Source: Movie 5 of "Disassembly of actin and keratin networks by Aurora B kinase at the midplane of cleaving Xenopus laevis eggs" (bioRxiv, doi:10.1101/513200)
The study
The authors use cell-free, actin-intact cytoplasmic extract of Xenopus laevis eggs, triggered into interphase with calcium, to study how the cytoplasm is organised before cell division. Beads coated with anti-AURKA antibody are added so that microtubule asters grow from them and meet at boundaries.

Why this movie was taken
It probes the mechanics of the cytoplasm. No kinase inhibitor is mentioned for this reaction. Extract is held as a layer about 20 µm thick between two coverslips. After aster boundaries formed, a 10 g weight was placed on one side of the top coverslip for about 30 s and removed; filming followed. Single panel, transmitted light (DIC, 40x oil), no fluorescence colours. The paper says small particles seen in DIC correspond to mitochondria and other vesicles; larger objects are not labelled. The printed clock runs from 0.026 to 16.753 s (a caption in the first frame says 14 sec; the difference is unexplained). Scale bar 50 µm.

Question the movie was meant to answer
How do particles in different parts of the field behave after the compression?

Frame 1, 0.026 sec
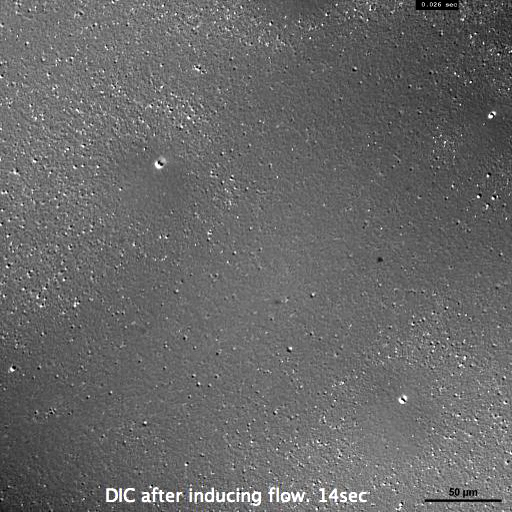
This is undiluted egg cytoplasm with no cells, yet it still builds cell-scale structures. Anti-AURKA beads act as artificial centrosomes, nucleating microtubule asters that grow until they meet. In related egg extracts, the antiparallel microtubules at such a meeting line recruit the chromosomal passenger complex with Aurora B, which locally disassembles microtubules and F-actin and softens the cytoplasm there (PMC7759381). Inside actin-intact asters, most organelles stay spread through the aster and move together with microtubules and F-actin as one gel; dynein draws only a small fraction inward (PMC7759381). The weight has squeezed the layer and been lifted, so the returning fluid should load that gel. Particles serve as tracers: linked cytoplasm should move together or resist, and weakly linked cytoplasm should flow and shear.

The asters appear to have already partitioned the cytoplasm. Three large refractile bodies, probably the beads, lie about 190–220 µm apart. Each sits in or beside a smooth, organelle-poor centre, with mitochondria and vesicles densest about 30–50 µm out. Organelle-poor corridors separate these territories: one runs from between the two right-hand asters through the centre toward the lower left, joined there by a branch between the left and right asters. These are probably the boundary zones, though microtubules, actin and Aurora B are unlabelled, and one frame cannot show whether anything is moving.

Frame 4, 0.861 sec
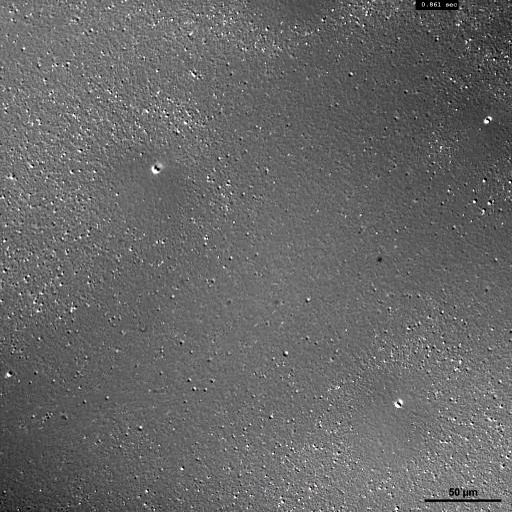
The asters move as coherent units, but the cytoplasm between them is already slipping ahead. All three beads, and the organelles around them, shift about 4 µm toward the lower left in 0.84 s, near 5 µm/s, keeping their spacing and neighbours; the smooth patch travels with its bead, which supports its being part of that aster. Several particles in the central corridor and its lower-left part cover about 6–7 µm in the same time, up to 8–9 µm/s. Other corridor particles, including some of the largest, move only at the asters' pace.

This is probably bulk flow as the released layer recovers. It is far faster than dynein, whose top speed is about 1 µm/s (PMC7759381), and it runs past the asters rather than toward them. Microtubules and F-actin probably hold each aster together, while part of the boundary cytoplasm is loosely linked enough to outrun them. Depth could contribute, since fluid midway between the coverslips flows faster than fluid near the glass. One dark spot stays put, so stage drift may add to the shared movement, but it cannot produce the difference between neighbours.

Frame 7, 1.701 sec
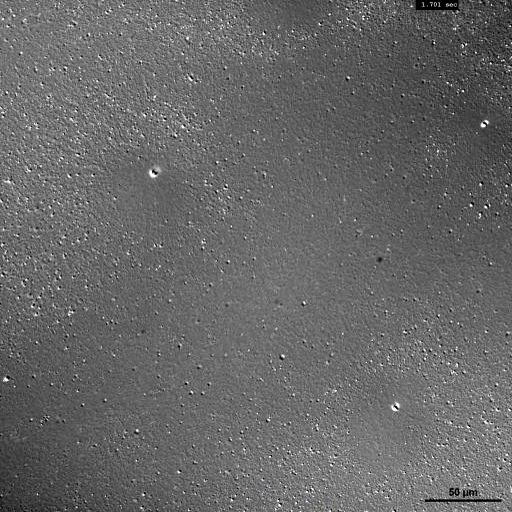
The asters are losing speed faster than the material between them, so shear along the boundaries is growing. The beads and their surrounding mitochondria and vesicles advance about 3 µm in 0.84 s, roughly 3.5 µm/s, down from about 5. Along the corridors, many particles still run at 5–8 µm/s: one in the central corridor moves about 8 µm, others there and toward the lower left about 5 µm, and several between the two right-hand asters about 4–5 µm. A group of four larger particles beside the central corridor moves only about 3 µm, in step with the asters. The smooth patch keeps its place beside its bead.

The fast particles lie mainly in the organelle-poor corridors and are almost absent within asters. That fits asters resisting as gel while the boundary yields, perhaps because fewer F-actin and keratin links remain there through local Aurora B activity, but none of these is labelled. Depth-dependent flow between the coverslips could widen the spread of speeds, though it does not readily explain why fast particles are concentrated between asters.

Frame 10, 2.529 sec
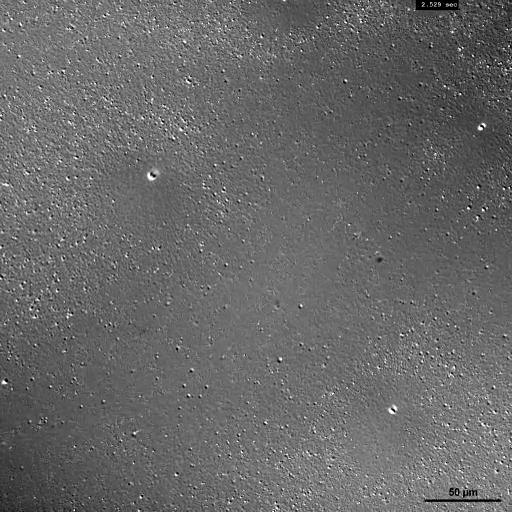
The asters keep slowing as units while a stream of particles along the corridors outruns them. The beads advance about 2–2.7 µm in 0.83 s, near 2.5–3 µm/s, and nearby organelles hold their arrangement. In the central corridor and its lower-left continuation, several particles travel about 3.5–5.5 µm, or 4–7 µm/s, and between the two right-hand asters a few reach about 4.5–6 µm/s. Other corridor particles still match the beads.

The lead is now about twofold and found along the whole line between the asters, not in isolated patches. It fits weaker coupling between asters, where fluid slips through a looser gel and carries unattached organelles; the slow particles among them are probably still bound to remaining filaments or to the glass, or lie near a coverslip. The steady slowing of the asters probably reflects fading pressure or growing elastic resistance in the network.

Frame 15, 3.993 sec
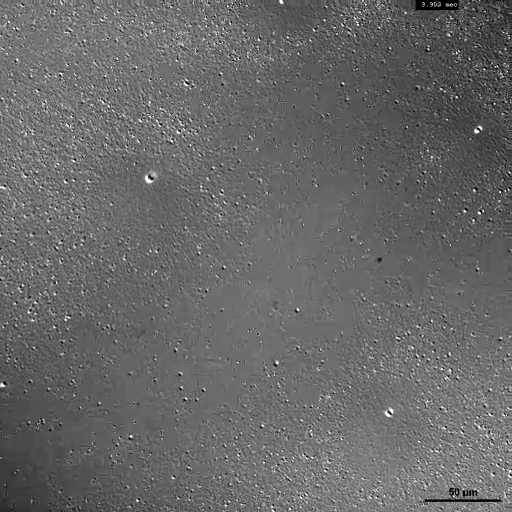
The asters are braking as units while the cytoplasm between them keeps streaming along the corridors. The beads advance about 2–3 µm in 1.46 s, near 1.5–2 µm/s, and the organelle cluster just below the right-hand bead keeps pace with it. Between the two right-hand asters, one large particle travels about 6 µm, and in the central corridor others cover about 5–8 µm, so yielding spans more than one gap. A fourth bead with its own smooth centre edges in at the upper border and drifts with the same coherent movement.

The fast tracers move at about 3.5–5 µm/s, two to three times the asters' speed. Microtubules, F-actin and perhaps keratin probably hold organelles within each aster, while a looser interaster gel lets fluid shear past. Several larger particles in the central corridor still move only about 3 µm, close to the beads, so some material there remains attached or lies near the glass. Fine texture in the corridor is smoothed by video compression here, so slow and fast tracers are both undercounted.

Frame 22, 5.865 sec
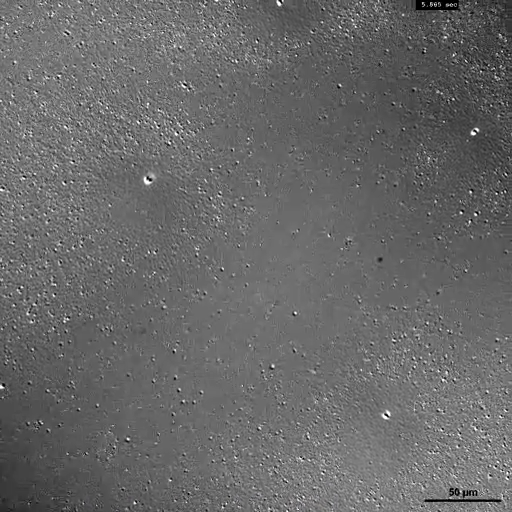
The asters are coming to a halt while cytoplasm between them keeps flowing, so boundary and aster are becoming mechanically uncoupled. The right and lower beads advance about 2.4 µm in 1.87 s and the left bead about 1.3 µm, roughly 0.7–1.3 µm/s, and their organelles travel with them. Between the right-hand asters, particles stream about 7.5–8 µm toward the centre, near 4 µm/s. In the central corridor, one covers about 7.5 µm and others about 4 µm, while neighbouring particles advance only about 2 µm.

The fastest tracers now move at least three times as fast as the asters, up from less than twofold at the start. Simple depth-dependent flow should slow all levels in proportion, so this widening ratio weakens it as the whole explanation. Elastic resistance, probably from microtubules, F-actin and keratin, may be stopping the asters while a weaker interaster gel yields to whatever pressure remains. Not everything in the corridor is loose: one particle that had been streaming is now slowing toward its slower neighbours, as if it had become caught.

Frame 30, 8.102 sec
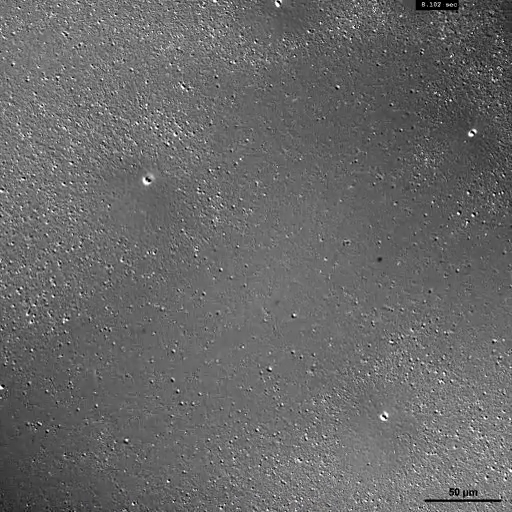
The asters have nearly come to rest, while cytoplasm streams between them along the length of the corridors. The left bead advances only about 0.7 µm in 2.24 s and the right and lower beads about 1.5–1.8 µm, roughly 0.3–0.8 µm/s; the organelle cluster below the right bead keeps pace with it. Between the right-hand asters, particles travel about 5–7 µm toward the centre. In the central corridor, one covers about 13 µm, near 6 µm/s, and another about 6 µm. Toward the lower left, one moves about 8 µm.

The fast particles form a narrow stream that follows the curve of the organelle-poor zone, turning where it turns. That is the pattern expected of fluid draining through a weakly linked channel past gel-held asters, and it is hard to obtain from depth alone. Embedded in the stream, some particles, often the larger ones, scarcely move, so they are probably caught on remaining filaments or resting against the glass. No aster springs back, so any elastic resistance remains inferred.

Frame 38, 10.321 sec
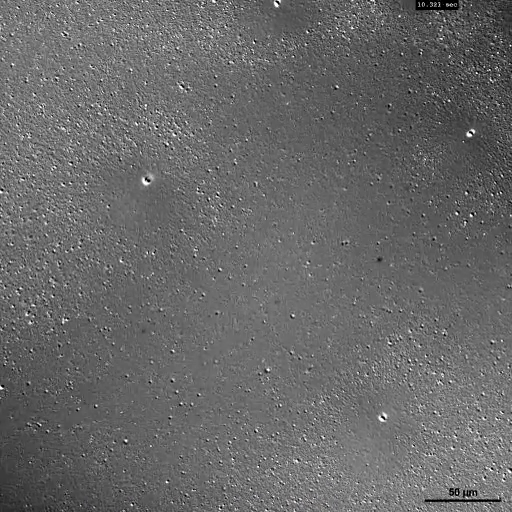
The asters keep creeping toward rest, while the stream between them shows no sign of slowing. The left bead advances about 0.3 µm in 2.22 s and the right and lower beads about 1.0–1.1 µm, roughly 0.15–0.5 µm/s, with organelles below the right bead in step. Particles between the right-hand asters travel about 7–8 µm, two in the middle of the central corridor about 7.5 and 11–12 µm, and one toward the lower left about 10 µm, near 5 µm/s. They slide past a close pair and a large particle in the corridor that hardly move.

The fastest tracers now lead the asters at least tenfold. Flow that persists while the asters stop points to pressure still draining through a permeable, weakly linked boundary, with the load on each aster borne by its gel or by adhesion to the glass. Simple depth-dependent flow should slow everywhere together, so it now explains little of the contrast, although depth or attachment may still separate fast from stationary particles within the corridor.

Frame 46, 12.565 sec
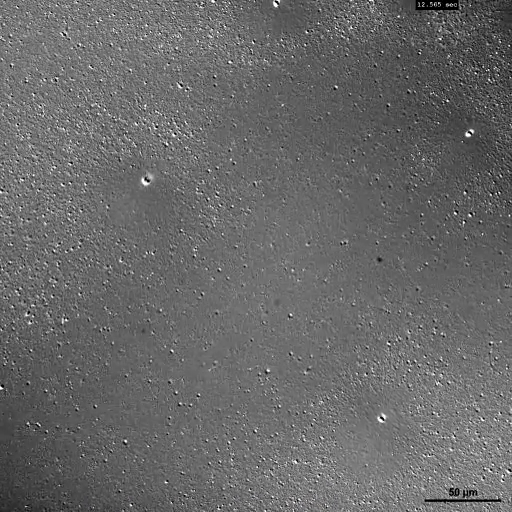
The asters are almost at rest, while particles stream steadily along the boundary corridors. The left bead advances only about 0.2 µm in 2.24 s and the right and lower beads about 0.8 µm (0.1–0.4 µm/s), with their organelles in step. Between the right-hand asters, particles cover about 7–12 µm; in the central corridor, two travel about 8 and 11 µm while a close pair beside them moves only about 1.5 µm. Toward the lower left, several move about 4.5–6 µm past others that scarcely shift.

The flow is therefore continuous from one end of the visible boundary to the other, rather than confined to one gap. Neighbours moving at very different speeds suggest mixed attachment within it: some organelles probably stay bound to F-actin, keratin or microtubules, or rest near the glass, while others ride fluid through the loosened gel. The asters still show no recoil, leaving elastic resistance unproven.

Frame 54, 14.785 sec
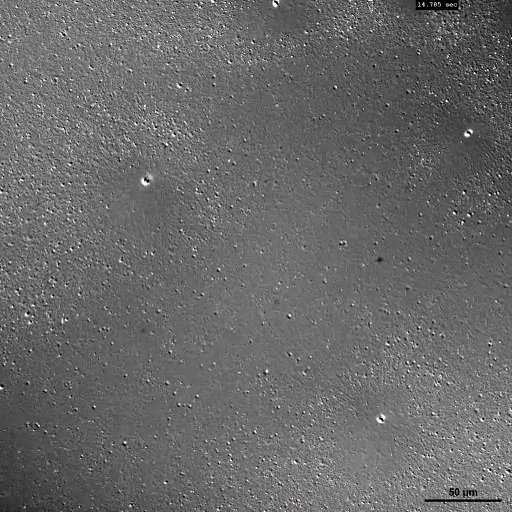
The asters are almost stationary, yet cytoplasm is still streaming along the whole boundary between them. The beads advance only about 0.2–0.8 µm in 2.22 s (0.1–0.4 µm/s). Particles between the two right-hand asters cover about 4–11 µm, two in the central corridor about 7.5 and 12 µm, and some toward the lower left about 7–9 µm, so the fastest still move at about 4–5 µm/s, more than ten times as fast as the asters. Residual pressure is probably still driving fluid through weakly linked cytoplasm, while actin, keratin and microtubules hold the asters.

The stream runs along the boundary, across the line joining neighbouring beads and toward none of them, and several times faster than dynein's roughly 1 µm/s (PMC7759381), so passive flow fits far better than transport. The close pair and several other large tracers in the corridor move only about 1 µm, so part of the boundary material remains anchored, on filaments or on the glass, while the rest flows around it.

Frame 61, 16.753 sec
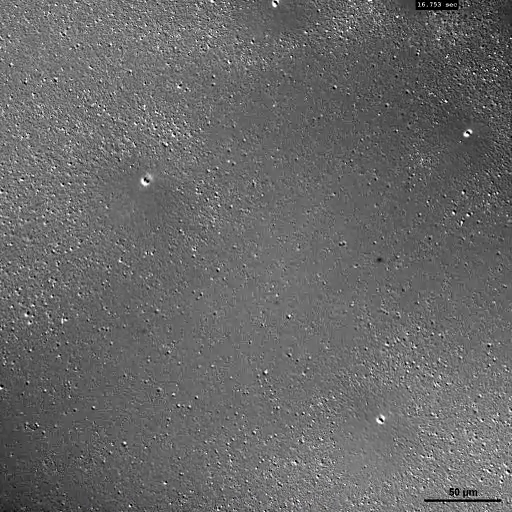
The asters have all but stopped, with no recoil, while the boundary cytoplasm is still flowing. The beads shift at most about 0.5 µm in 1.97 s (0.25 µm/s or less), and the organelles around them keep their arrangement. Between the right-hand asters, particles cover about 6–9 µm, near 3–5 µm/s. In the central corridor, two that had been streaming side by side move about 4–5 and 8 µm; farther along the corridor others move about 3–6 µm. The close pair again shifts only about 1 µm. One particle that had been caught in the central corridor is moving faster again, about 6 µm.

Over the movie, organelles within asters moved and stopped together, while particles along the boundary kept flowing parallel to it. This fits gel-like asters, probably held by microtubules, F-actin and keratin, separated by a softer, more permeable zone. In similar egg extract, Aurora B activity loosens the midplane into a nearly viscous liquid within an F-actin-dependent gel (PMC13640693), so local filament loss is a plausible cause, but it is unlabelled here. Without recoil, glass adhesion or viscous drag could have helped stop the asters as readily as elasticity.

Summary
Undiluted egg cytoplasm builds microtubule asters around anti-AURKA beads. In actin-intact extract, F-actin, keratin and organelles move with the microtubules of each aster as a soft gel (PMC7759381). After the weight was lifted, the asters drifted one way at about 5 µm/s (0.026–0.861 sec), slowed to about 1 µm/s by 5.865 sec, and had almost stopped by 16.753 sec, without recoil. In total, the left bead moved about 14 µm and the right and lower beads about 19 µm, and organelles near them kept their places to within about 1–2 µm. Particles in the organelle-poor corridors between asters behaved differently. Some already outran the asters in the first second, at up to 8–9 µm/s, and from about 6 sec to the end the fastest still streamed at about 3–6 µm/s. They followed the boundary from between the two right-hand asters, around the centre and on toward the lower left; one was followed for about 50 µm while the nearby beads moved less than 5 µm. The likely reading is that asters hold together as gel while the boundary cytoplasm is softer and more permeable. Filaments and Aurora B are unlabelled.

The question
Largely answered. Organelles near beads moved and slowed with their asters throughout, as parts of coherent units. Particles along the boundary kept flowing after the asters braked, in the right-hand gap, the central corridor and its lower-left part alike, so the cytoplasm sheared there. The fast particles' lead grew from less than twofold to more than tenfold, and such particles were rare inside asters, so neither stage drift nor simple depth-dependent flow explains the contrast. The boundary is not uniformly fluid: some corridor particles, including several of the largest, moved and stopped with the asters, and at least one streaming particle slowed to their pace and later sped up again. These may be bound to remaining filaments or lie near the glass. Boundary positions are inferred from organelle density, and this movie alone cannot show why linkage is weaker. In the study's control reactions, F-actin clears in connected bands between asters and does not with an Aurora B inhibitor, which fits but was not tested under flow here.

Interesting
1. The left and right beads drew about 7 µm closer, roughly 3% of their spacing, and the left and lower beads about 4 µm, while the right and lower beads kept theirs. None rebounded. The material between may have deformed irreversibly, or the flow may simply weaken toward the left. The convergence is fairly certain; its cause is not. Longer filming, repeated loading and tracking across the whole layer would test this.

2. Fast and nearly stationary particles lie side by side in the same corridor. Remaining filaments may hold some, or particles near the coverslips may sit in slow fluid or stick while those at mid-depth stream. I am sure of the pattern, not its cause. Particle tracking at several depths with labelled F-actin, keratin and Aurora B, with and without an Aurora B inhibitor, would separate these.

3. The asters slowed more than tenfold while the fastest boundary flow held at several µm/s from about 6 sec. Pressure may still drain through the permeable channel after gel elasticity or adhesion has stopped the asters. The difference in time course is clear; its explanation is a guess. Measuring flow in asters and boundary at several known pressures, with and without F-actin, would test it.

